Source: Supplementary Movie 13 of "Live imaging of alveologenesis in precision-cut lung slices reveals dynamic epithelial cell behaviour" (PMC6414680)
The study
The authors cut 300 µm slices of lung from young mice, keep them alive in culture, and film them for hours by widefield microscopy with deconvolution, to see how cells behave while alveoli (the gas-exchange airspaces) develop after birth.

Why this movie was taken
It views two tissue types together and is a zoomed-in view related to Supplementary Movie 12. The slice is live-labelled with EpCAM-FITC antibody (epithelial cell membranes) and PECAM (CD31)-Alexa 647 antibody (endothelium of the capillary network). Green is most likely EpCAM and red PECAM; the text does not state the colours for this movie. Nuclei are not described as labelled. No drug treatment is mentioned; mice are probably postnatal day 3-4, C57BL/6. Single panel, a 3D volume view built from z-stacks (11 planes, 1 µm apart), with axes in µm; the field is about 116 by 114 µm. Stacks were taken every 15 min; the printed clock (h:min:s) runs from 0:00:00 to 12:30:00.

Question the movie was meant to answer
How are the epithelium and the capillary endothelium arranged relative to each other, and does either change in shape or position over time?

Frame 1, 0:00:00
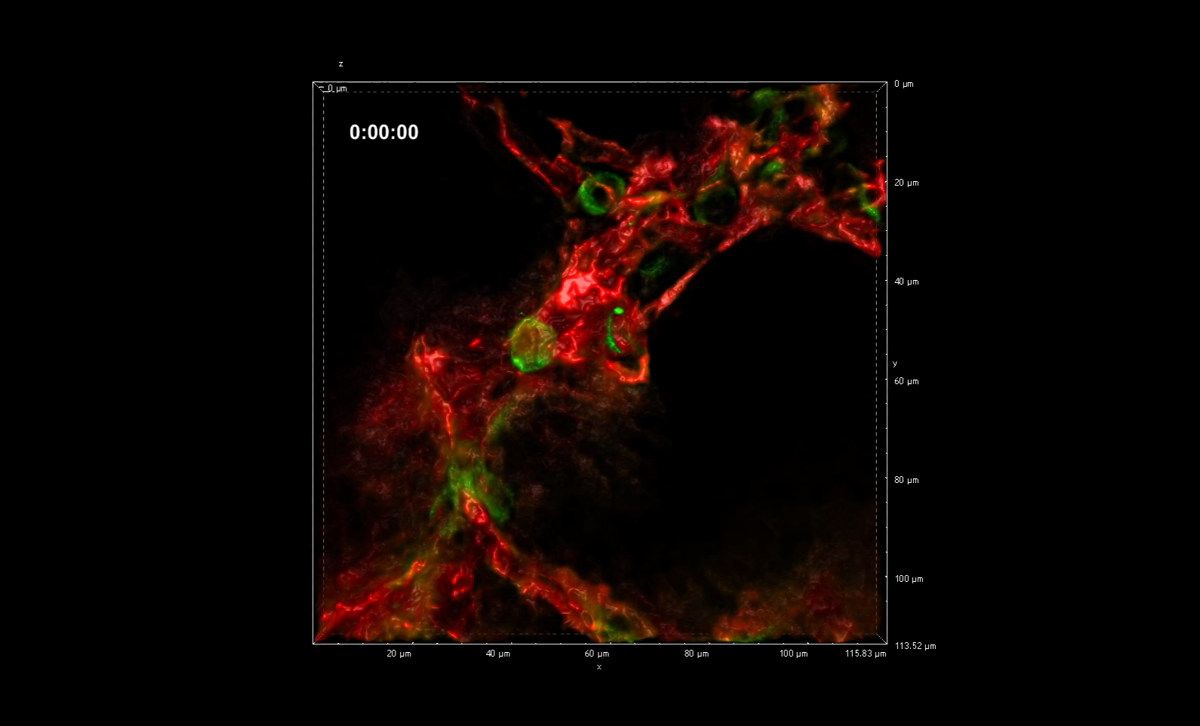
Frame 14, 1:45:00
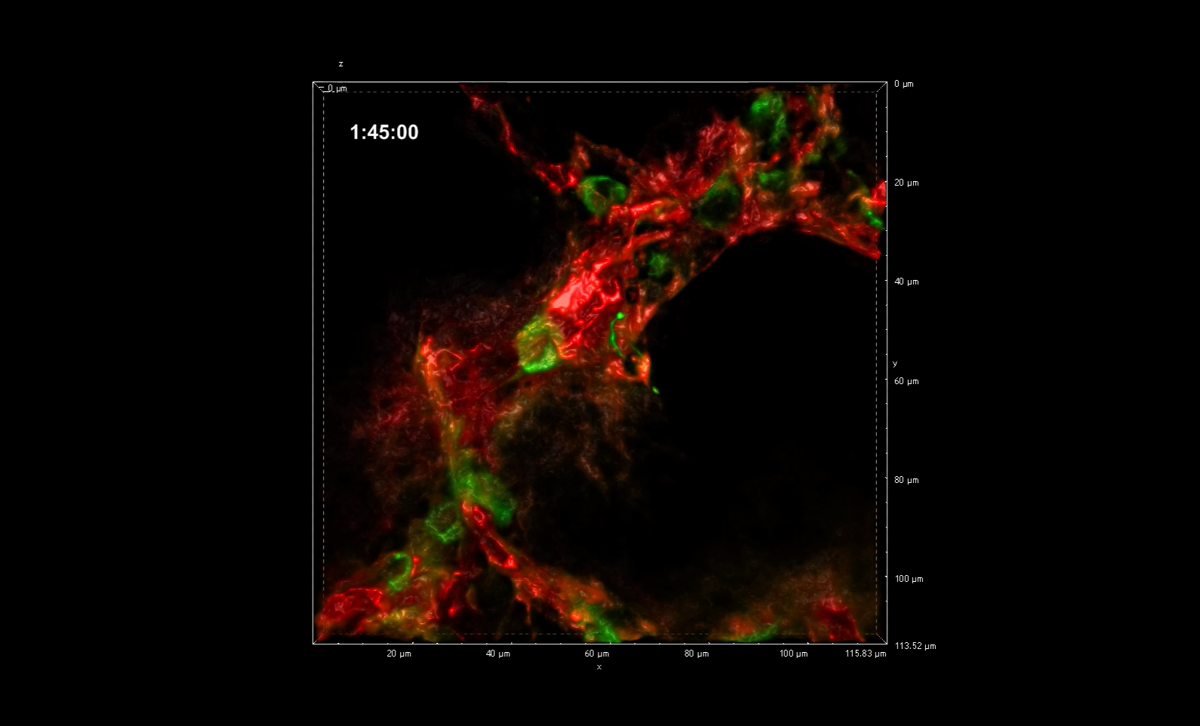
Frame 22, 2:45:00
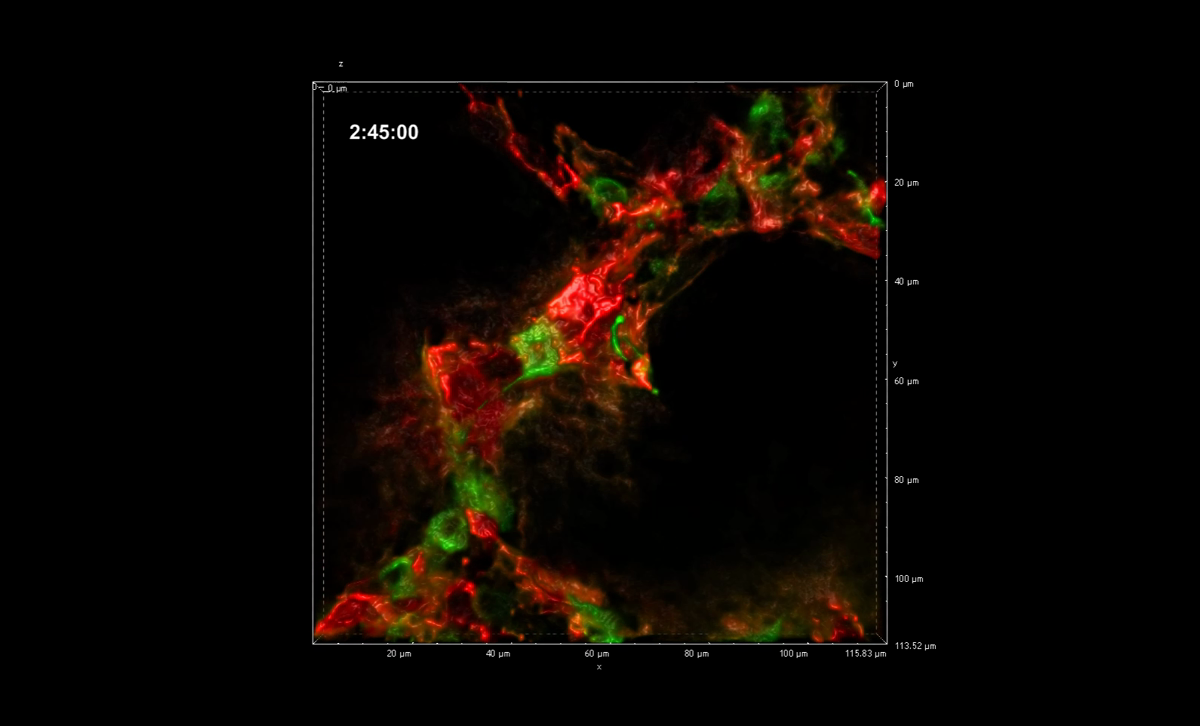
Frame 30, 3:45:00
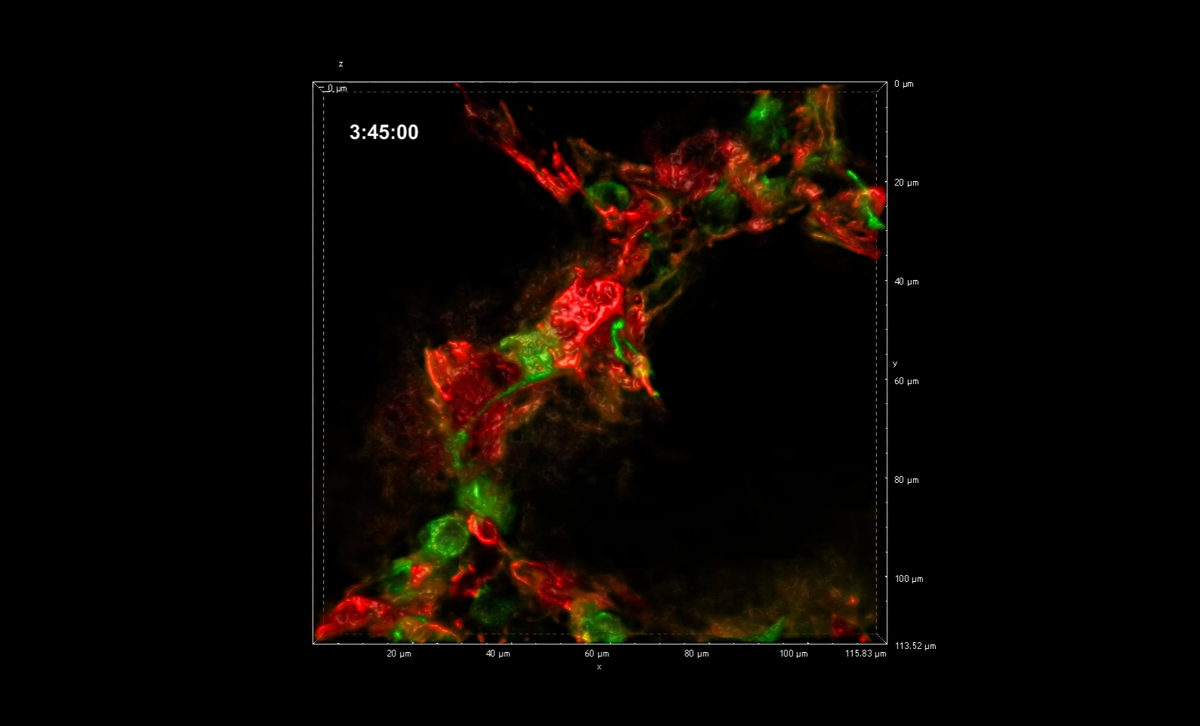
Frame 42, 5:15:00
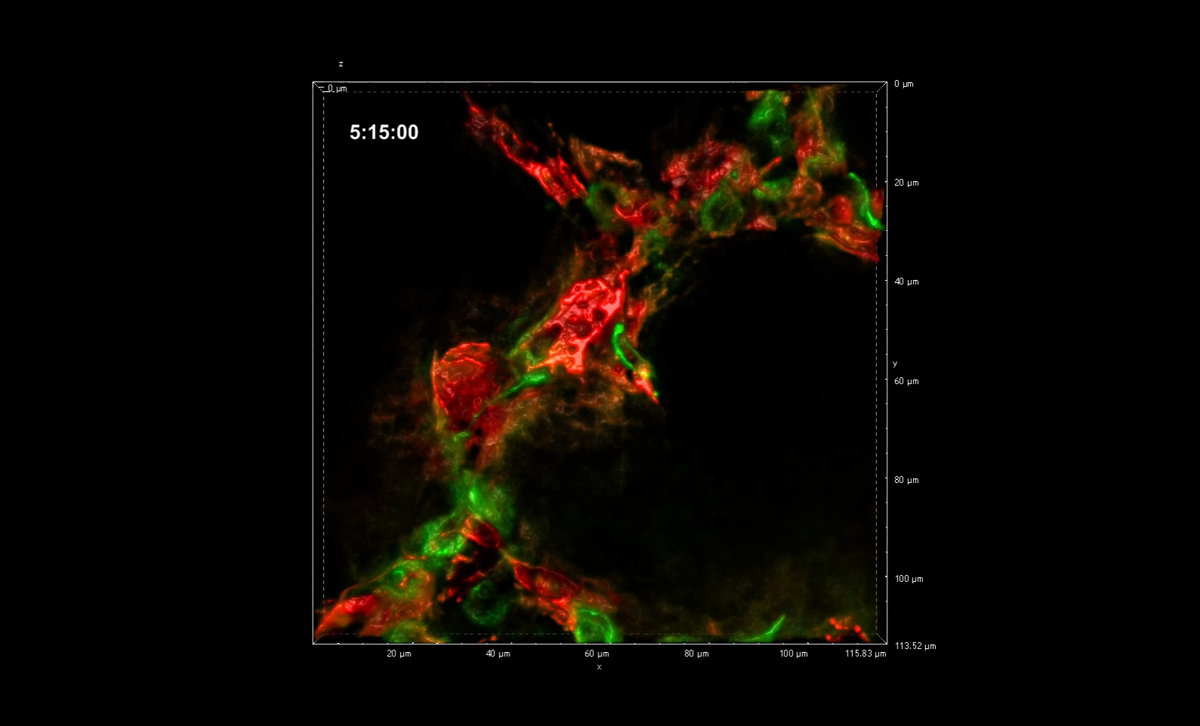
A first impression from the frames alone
Epithelial profile holds still for hours while the capillary bend a few µm away changes shape several times. Seen: an EpCAM-bright knob at the inner end of the spur is present at 0:00 and stays at nearly the same place to 12:30. The PECAM profile beneath it goes from open loop to ring with a gap (1:45), compact point (2:45), broad rimmed lobe (9:00) and drawn-out point (10:15). Inference: two tissues at one site, imaged through the same depth, change at different rates. This is better evidence for endothelial remodelling against a fixed epithelium than comparing distant cells, because the spur is its own reference. Caveat: a thin epithelial sheet standing edge-on would look constant at many depths, so its stability does not by itself exclude tilt.

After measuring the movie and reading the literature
Lung spur: both tissues change, neither holds still
In one small tissue spur in a cultured newborn-mouse lung slice, the lining layer said to stay still shifts, doubles and stretches to the spur tip during the first hours, so it is no fixed marker against which to judge the changing capillary beside it.

First, a limit: the decisive test, comparing shapes after registering the original stacks in z, cannot be run on a rendered movie. The case is one spur in one specimen.

The first reader proposed that the spur's epithelium stays put for 12.5 h while the capillary beside it changes shape, giving a built-in reference. The capillary half is visible: PECAM passes from an open loop to a gapped ring, a wedge, a rimmed lobe and a point. Movie 12 shows the same spur doing this.

The epithelial half fails. The bright EpCAM knob persists, but its upper edge moves 3.8 µm against drift of about 0.4 µm. The profile begins as a knob and short arc; a tip dot appears near 1:30, a second rail forms, and by about 6 h EpCAM is continuous to the tip, the bright fraction of the path rising from 0.46 to 1.0. Rising green background may add brightness, but the new geometry is visible.

Relative rate depends on the period. In the first 5 h PECAM changed more than EpCAM in only 0-3 of 20 steps, depending on box: the reverse of the claim. At 5-9 h PECAM changed more in 11-14 of 16 steps: the claimed direction. Later counts depend on the box (2-13 of 14). The middle phase counts against a simple 'equal rates' reading, as do EpCAM-aligned correlations after 3 h (0.84 v 0.80). Yet it is common elsewhere: 53 of 136 overlapping field boxes show at least 14/16. Nothing singles out this spur.

The cause is untested. Stacks span 11 planes and were aligned in X and Y only, so depth or tilt is credible; so are real deformation and epithelial extension. Covariation with the rest of the field does not decide: PECAM r = 0.49 falls to 0.17 after detrending, whereas EpCAM rises from 0.07 to 0.51.

The authors already present this spur as an extending septum holding both tissues, without rates. Figures 3, 5 and 9 and Supplementary Figures 1, 4, 5 and 8 do not show the experiment. A later light-sheet study, PMC11949025, reports both tissues moving ex vivo and warns that septal tips can be an imaging artefact. What is left is an uncontrolled, one-spur difference over four hours, not a fixed epithelium beside a remodelling capillary.

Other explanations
1. Endothelial remodelling against fixed epithelium for the whole movie (first reader): 0.04. Against: EpCAM growth and shift, and PECAM leading in only 0-3 of 20 early steps. For: knob always present; knob-aligned persistence 0.66 v 0.59 at 4 h.
2. A narrower form, PECAM remodelling against nearly steady EpCAM after about 5 h: about 0.12 as a real biological difference. For: 14/16 steps in three of four boxes; at 6:45-7:00 PECAM changes with little EpCAM change. Against: 53/136 field boxes do the same; sum- or red-aligned correlation after 3 h at 4 h lag is a tie (0.80 v 0.80); no depth control. Finer PECAM texture could decorrelate faster (inference), though heavy blur does not remove the bias.
3. Depth or tilt change as main cause: about 0.3. For: 11-plane stack, X-Y alignment only, dot emerging from background. Against: tip position steady. Field covariation evidence is inconclusive.
4. True EpCAM cell extension along the spur as main cause: about 0.3. For: rising continuity with stable tip. Against: depth entry and antibody kept in the medium can mimic it.
5. Rendering or labelling: contributory. Red is darkened under bright EpCAM at 0 h (44 v 82) but not on average at 3 h (110 v 101).

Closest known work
Nearest opened: PMC6414680 (source; text, Movies 12/13): the same spur as an extending septum with both tissues, no rates. PMC11949025 (JCI Insight 2025; opened at relevant passages): live volumes of P5 slices, endothelial cells migrate, flatten and rearrange with connectivity maintained; epithelium also moves; argues septal tips can be a single-plane artefact. Same: both tissues dynamic ex vivo. Differs: genetic reporters, deeper volumes, no single-spur comparison. Not opened, search results only: PMC11068427 and PMC6881265, capillary-layer maturation and 3D capillary networks. Left as new: nothing established; only an uncontrolled one-spur rate difference at 5-9 h.

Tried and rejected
My first report said the two channels change at about the same rate and that no lasting difference followed 6:45; windowed counts show this was an average over opposite phases, and it is withdrawn. My field-covariation argument for depth did not survive detrending. Knob alignment favours the claim but presupposes it and jumps by about 1.6 µm near 9-9.5 h. Red-, green- and sum-aligned tests: whole-movie 4 h EpCAM v PECAM 0.72 v 0.76, 0.78 v 0.78, 0.73 v 0.77; post-3 h 0.80 v 0.80, 0.84 v 0.80, 0.80 v 0.80. Dark-hole counting failed its positive control (about 0 at 1:45, where a gap is visible). PECAM area is noisy. Early EpCAM segmentation switches objects before 2 h. Duplicated frames and in-plane drift do not explain the result.

